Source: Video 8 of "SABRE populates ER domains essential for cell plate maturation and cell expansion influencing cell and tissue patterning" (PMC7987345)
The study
The authors delete SABRE, a gene known from seed plants to affect cell expansion and polarity, in the moss Physcomitrium patens. They use live imaging to study where the protein is and what it does in growing and dividing cells.

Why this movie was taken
It compares the endoplasmic reticulum (ER) in living protonemal cells with and without SABRE. Protonemata are filaments whose apical cell grows at its tip. Both lines express SP-GFP-KDEL, a GFP marker of the ER lumen, shown in greyscale; the ER also outlines the nuclear envelope. There are four panels, left to right: control, single medial focal plane; control, maximum projection of the confocal Z-stack (MaxIP); sabre null, single medial plane; sabre null, MaxIP. Stacks were taken every 10 min; the printed clock runs from 0 to 190 min. Scale bar 5 µm. Whether brightness was scaled equally between panels is not stated.

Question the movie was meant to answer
How is the ER organised in control and sabre-null cells, and how does it behave over time?

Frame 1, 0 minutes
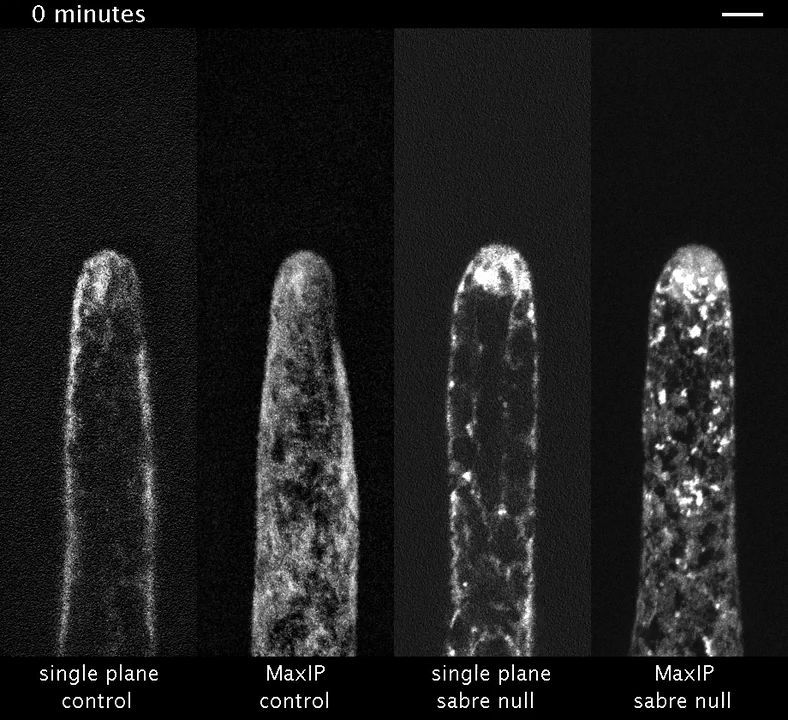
The apical cell of a moss protonema extends by fusing secretory vesicles with the membrane and wall at its dome, and the ER supplies much of that traffic: it folds and exports secreted proteins, makes lipid and stores calcium. In plant cells generally, the ER is a continuous network of tubules and sheets pressed against the cortex by the central vacuole, crossing it in cytoplasmic strands and remodelled largely by actin and myosin. SP-GFP-KDEL fills the lumen, so it reports where ER volume lies. The experiment asks whether that network keeps its form without SABRE while the cell grows.

In the control, the ER already forms a fairly even cortical layer, thin along the flanks in the medial plane and a fine mesh in projection, with modest enrichment in the apical cytoplasm. The sabre-null cell also keeps ER at its tip and cortex and in internal strands, so the network has not been lost. Its lumen, however, is gathered into bright clumps, micrometre-sized or less, densest just behind the dome and scattered along the shank. The dark gaps between them are probably chloroplasts and vacuole. Unequal display scaling could exaggerate brightness, but not readily create this patchiness. The clumps may be swollen cisternae or stacked, aggregated sheets; one time point cannot show whether they persist.

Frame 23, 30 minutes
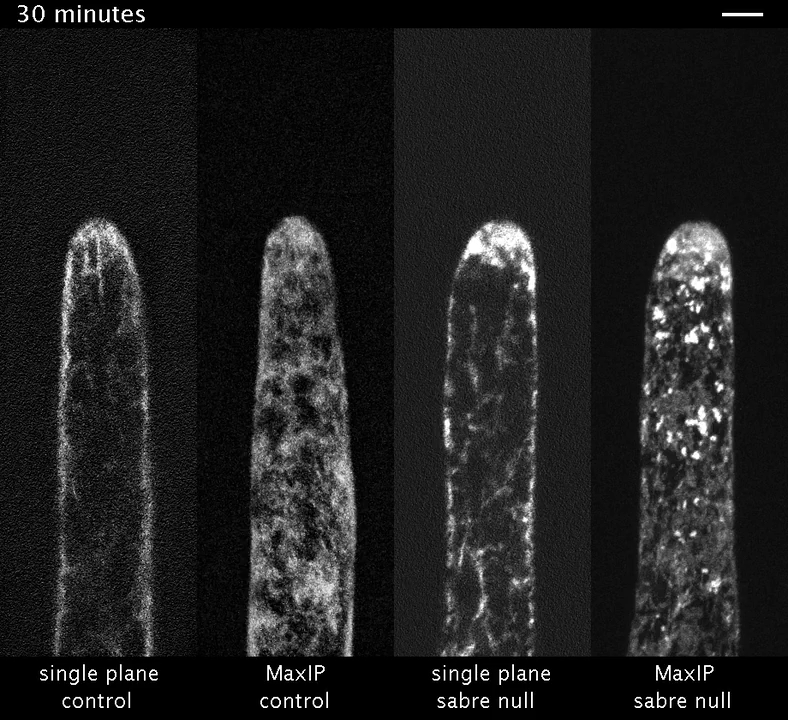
Both apical cells keep growing at the tip while the ER remodels behind it, so deleting SABRE has not stopped polarised secretion in this cell. Over 30 minutes the control dome advances about 4 µm and the sabre-null dome about 3 µm; one cell of each cannot establish a difference in rate. In both, the ER-rich apical cap travels with the dome, so ER must be carried forward or made there as fast as the cell extends.

The sabre-null clumps now prove persistent as a population: bright aggregates are present at every time point. Their arrangement along the shank changes, however, and internal strands are redrawn, so they are not fixed deposits. They may be transported, probably by actin and myosin as in other plant cells, or may form and disperse; 10-minute sampling cannot separate these. The control network also rearranges, opening rounded gaps (probably around chloroplasts) and showing fine lengthwise strands behind its dome, but its lumen never gathers into comparable clumps.

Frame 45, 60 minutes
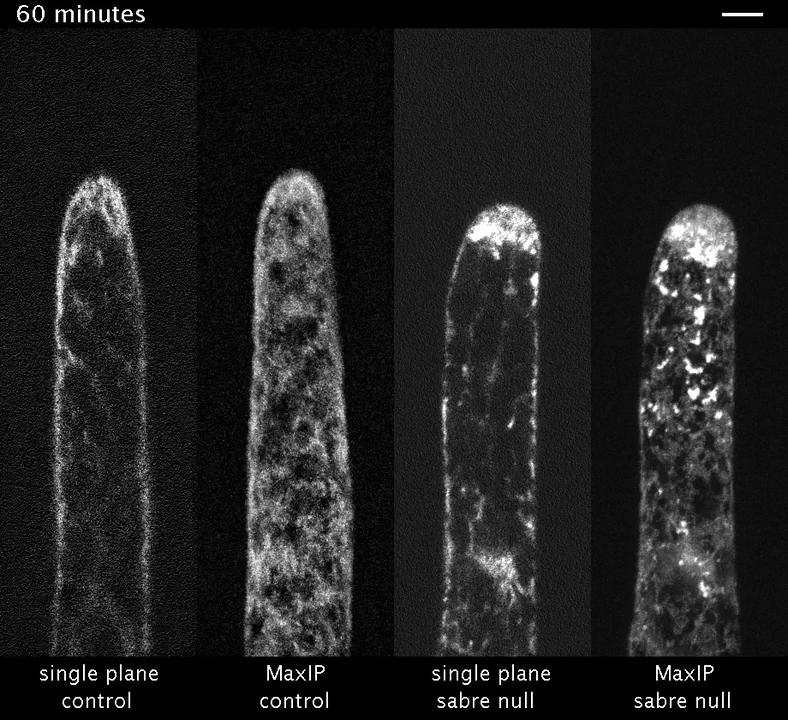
The null cell appears to be entering mitosis. Deeper in the cell, internal ER strands converge by 50 minutes on a rounded, nucleus-sized region filled with diffuse ER and capped by dense ER on its tip side; by 60 no envelope is visible, and a dense ER patch lies nearer the tip with an ER-poor zone behind it. Dividing maize cells also gather ER at the spindle poles (PMC10360171), so the patch is probably ER at the tipward pole, although no chromosome or microtubule marker confirms it. A faint arc at the control's base may be its nuclear envelope.

The control cell kept extending steadily, by about 5.5 µm in 30 minutes, while the sabre-null cell gained only about 2 µm, with almost no advance in the first 10 minutes. The null cell still delivers wall and membrane to its dome, so tip growth is slower here rather than abolished. One cell per line cannot show that losing SABRE is the cause, and the null's approach to division may contribute.

The null ER stays aggregated. Clumps lie beneath the apical cap and through the upper shank, while farther back the network is a dimmer mesh with few clumps, so lumen gathering is regional. Their positions keep changing, again indicating mobility or turnover. The control redraws its strands without comparable clumping.

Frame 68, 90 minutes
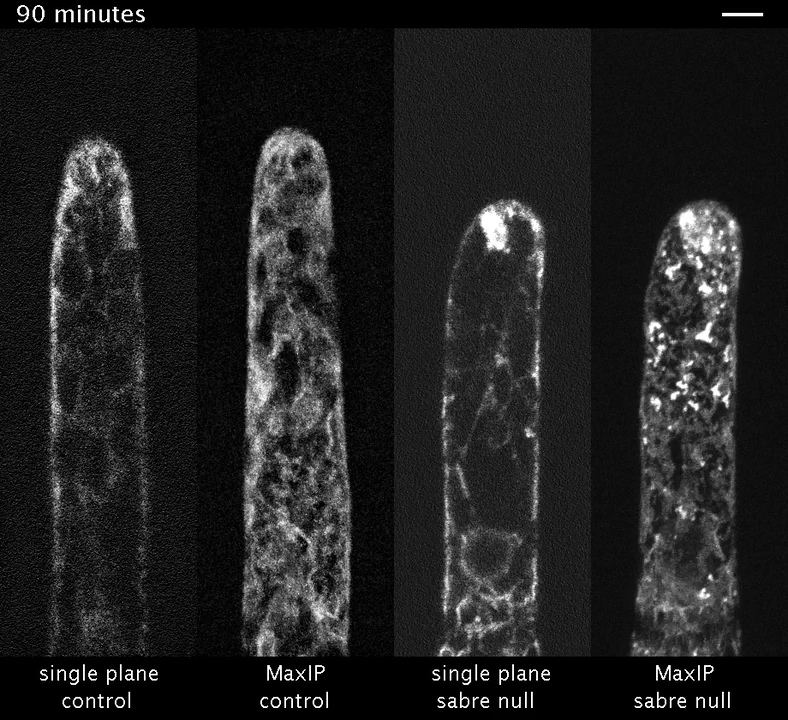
The sabre-null cell divides in this interval. At 70 minutes a small ER ring, about 4 µm across, sits within the tipward ER mass, probably the envelope re-forming around the apical daughter nucleus. By 80 it is crisp and about 6 µm wide, and behind it fine lengthwise ER strands cross an ER-poor zone bisected by a faint transverse line. This resembles ER in a phragmoplast with the new cell plate, and the line is still there at 90. At 50 minutes the ER-filled nuclear region occupied that site, so the line is a new septum, not an older wall. The basal daughter nucleus is not seen, probably because it lies beyond the field. SABRE loss has therefore prevented neither envelope reassembly nor the start of a septum here; whether the wall forms normally cannot be judged. The envelope is fainter and more angular at 90, through refocusing or cytoskeletal pull.

The null dome gains about 0.5 µm, all before 70, against about 5 µm in the control, so the near-stall coincides with cytokinesis.

The null ER stays active: the broad apical cap narrows to a dense aggregate on one side of the dome, and shank clumps rearrange. The control ER coarsens by 90, opening elongated gaps that reach into its dome, probably around chloroplasts or vacuole, without condensing into null-like clumps.

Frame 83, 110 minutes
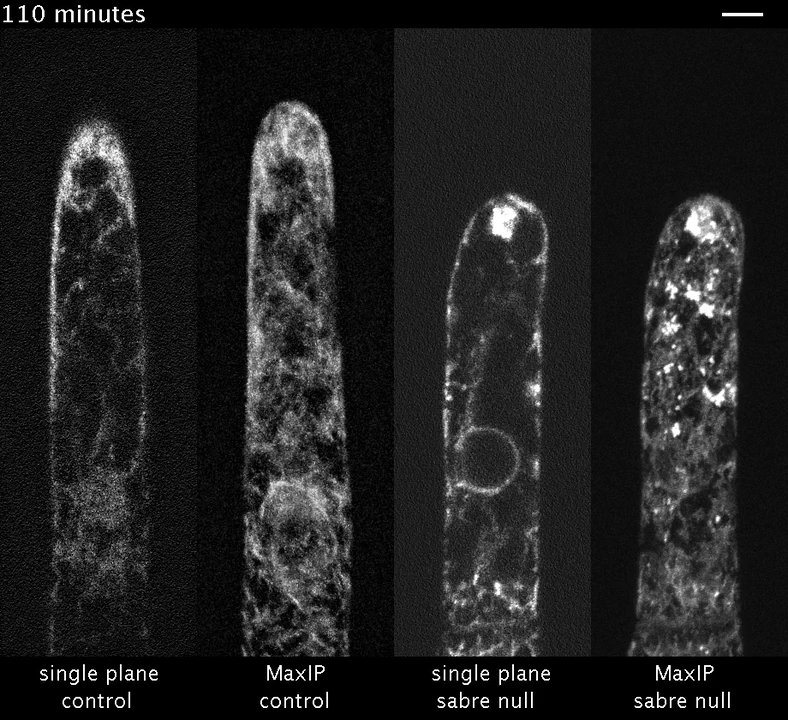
The null's apical daughter nucleus runs toward the tip while the control cell enters mitosis. The null nuclear envelope travels about 12 µm in 20 minutes while its dome gains only about 0.8 µm, so this is active transport after division rather than carriage by growth; the nucleus also swells from about 6 µm across at 80 to nearly 8 µm and becomes smoothly round, as expected when a daughter nucleus returns to interphase. Kinesins of the KCH family help position nuclei in moss protonemata (PMC8298521), so microtubule motors may act here. Neither this run nor the envelope's form visibly needs SABRE. Behind the nucleus, a faint ER line still marks the new septum, with ER gathering on its tip side.

In the control, an ER-outlined nucleus about 8 µm wide enters view at 100, with ER drawn out tipward from it. By 110 that envelope is gone from the medial plane, replaced about 6 µm nearer the tip by two diffuse ER masses along the cell axis; in projection they form a large, tapered outline, probably ER around a spindle. The control dome still advances about 3 µm, so entering mitosis has not yet slowed it. Its apical ER forms an even cap in front of a rounded gap, probably a chloroplast or vacuole.

The null's dense subapical aggregate persists while its shank clumps keep rearranging.

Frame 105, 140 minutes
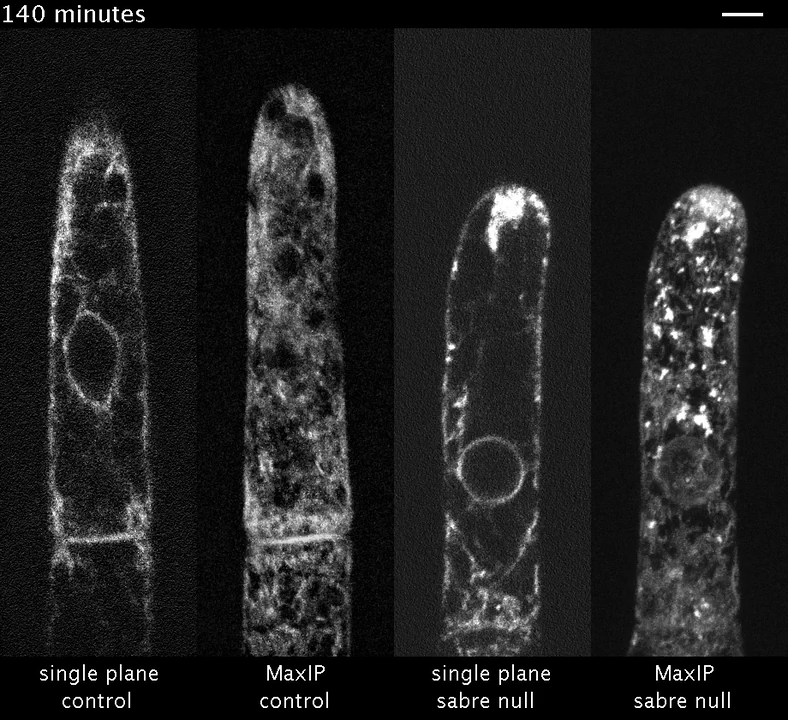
The control apical cell has divided. At 120 minutes its ER-outlined nuclear region is replaced by diffuse ER, with rounded outlines at either end in projection and a faint straight ER line already crossing between them; by 130 the line is bright and spans the cell between two daughter nuclear outlines. Chromosome segregation therefore probably falls between 110 and 120. In plants, a microtubule phragmoplast guides vesicles that build the cell plate, and in maize ER gathers at or near the plate in telophase (PMC10360171); this line probably marks ER at or beside the new septum.

By 140 the apical daughter has a crisp, lemon-shaped envelope and its nucleus has moved about 6 µm tipward in 10 minutes, a run like that of the null's daughter nucleus. Tip advance slows to about 0.5 µm per 10 minutes after 120, around division.

The null cell does not divide again. ER masses on the tip side of its septum at 120 and 130, and the septal line strengthens by 140. In the control the line became bright within 10 minutes of its first trace; in the null this took far longer, although changing focus may contribute. The null nucleus stops advancing and by 140 slips back about 1.5 µm, its envelope intact, while the apical aggregate broadens into the dome and trails backward. The dome gains about 1 µm, and shank clumps persist, still rearranging.

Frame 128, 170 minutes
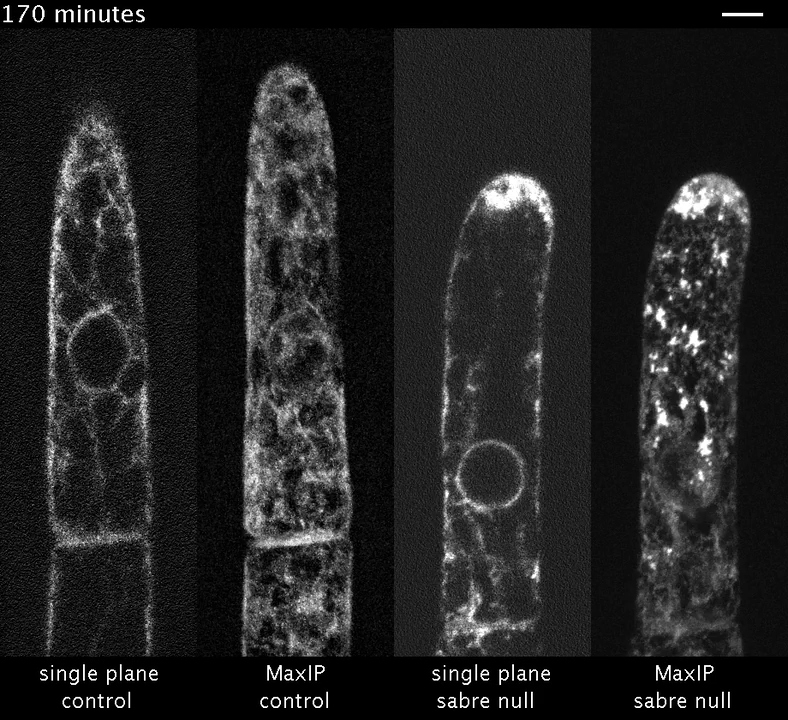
The control's apical daughter is resuming tip growth while its ER changes from a dividing to an interphase layout. Dome advance rises from about 0.5 to about 1 µm per 10 minutes, still below the pre-division rate. ER massed at the corners of the septum disperses after 140, but the ER line at the septum persists and looks broader by 160, probably cortical ER lining both sides of the new wall. The nucleus does not simply migrate tipward: it advances about 3 µm by 150, retreats similarly by 160, then moves partly forward again. Its envelope is rounder at 150, pointed at 160 and rounder at 170, suggesting varying cytoskeletal pull. By 170, fine ER strands link it to the cortex and run toward the septum.

The null dome gains about 1.5 µm at a steady 0.5 µm per 10 minutes while its septum holds still, so growth has resumed after division, at about half the control's recovering rate. Its apical ER loses the trailing arm and compacts into a bright cap filling the dome. ER massed above the septum thins by 170, leaving a distinct line there. Shank clumps persist and rearrange, while the round nucleus stays almost in place.

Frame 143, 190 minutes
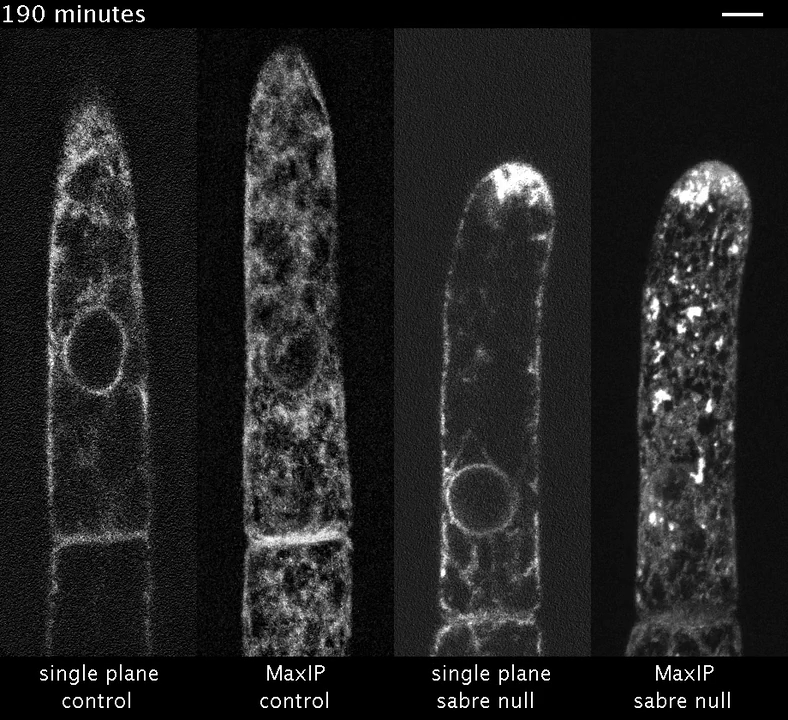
The control's apical daughter keeps extending at about 1 µm per 10 minutes: its dome gains about 0.8 µm by 180 and 1.2 µm by 190, while its septum holds still. Its nucleus stays almost in place and becomes oval. The strands linking it to the septum leave the plane and mesh fills in ahead, without null-like clumps.

The null dome appears to gain about 1.5 µm, but the ER at its septum shifts tipward by nearly 1 µm, so much of this may be drift and true extension remains slight. Its nucleus holds until 180, then retreats about 2.5 µm toward the septum and settles against one flank, with ER strands fanning tipward from it. The septum shifted the opposite way, so drift cannot explain the retreat; it suggests active repositioning of this daughter nucleus, probably cytoskeletal.

The null's apical cap persists. Some clusters midway along the shank keep their arrangement from one time point to the next, so some aggregates probably last 10 minutes or more while others rearrange. The lasting difference is where lumen gathers; cortical ER, strands and nuclear envelope still form without SABRE.

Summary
A moss apical cell grows by exocytosis at its dome, supplied by an ER that remodels as the cell extends. Both cells also divide here. The control keeps an even cortical mesh with a modest apical cap and extends about 18 µm by 110 minutes. By then its nuclear envelope has given way to diffuse ER; a faint ER line crosses the cell at 120 and is bright by 130, marking the new septum between daughter nuclei. Growth slows to about 0.5 µm per 10 minutes, then recovers to about 1, below its earlier 1.6.

In the sabre null, the ER lumen gathers into bright clumps under the dome and along the shank throughout. They rearrange, so they are not inert deposits. Its dome advances about 5 µm by 60 minutes, nearly halts from 70 to 90 as the cell divides, then gains about 0.5 µm per 10 minutes. ER masses in the nuclear region at 50–60; a small daughter envelope re-forms by 70, and a faint septal ER line appears by 80. The apical daughter nucleus runs about 12 µm tipward between 90 and 110, stops, then falls back toward the septum, by about 2.5 µm between 180 and 190. Its envelope looks normal.

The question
The movie answers clearly for these two cells, but only partly for the genotypes. Control ER is an evenly spread, remodelling network, whereas null ER keeps cortical sheets, strands and a nuclear envelope but concentrates its lumen into clumps, covering about 11–17% of the distal 30 µm of the null projection against 1–4% in the control, when brightness is judged against each cell's own median. The projections at 0, 60, 110 and 190 minutes show this best; the medial planes at 110 and 140 show the null's apical aggregate beside a smooth envelope. Unequal brightness scaling could exaggerate the clumps but not create their patchiness. Other null cells filmed in this study have milder clumping in single planes, so this cell may be a strong example. The movie cannot show whether clumping causes slow growth, how clumps move or turn over within 10 minutes, or whether the null's septum is built normally.

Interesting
1. Each cell's tip slows around its own cytokinesis (control 120–150 minutes, null about 70–90). Secretion may be diverted to the septum, or the cytoskeleton reorganised. The null was already slower beforehand and recovers less, so division explains the near-stall better than the overall deficit. The cause is a guess. Test: track exocytic vesicles, actin and microtubules through many divisions.

2. The null's apical ER is most compact just after division (90–110) and still dense at 190. Aggregation could block secretion, or slowed growth could let ER accumulate. Confidence is low, since clumps precede the stall. Test: bleach clumps to check continuity with the network, image faster, and arrest control growth to see whether clumps form.

3. The null's septal ER line is faint at 80 and becomes strong only by about 140, whereas the control's brightens within 10 minutes. ER may settle at the new wall late without SABRE, but focus, and a septum near the edge of the field, could mislead. The null nucleus's return toward the septum recurs in other null cells of the study. Test: membrane, callose and microtubule markers with faster sampling.

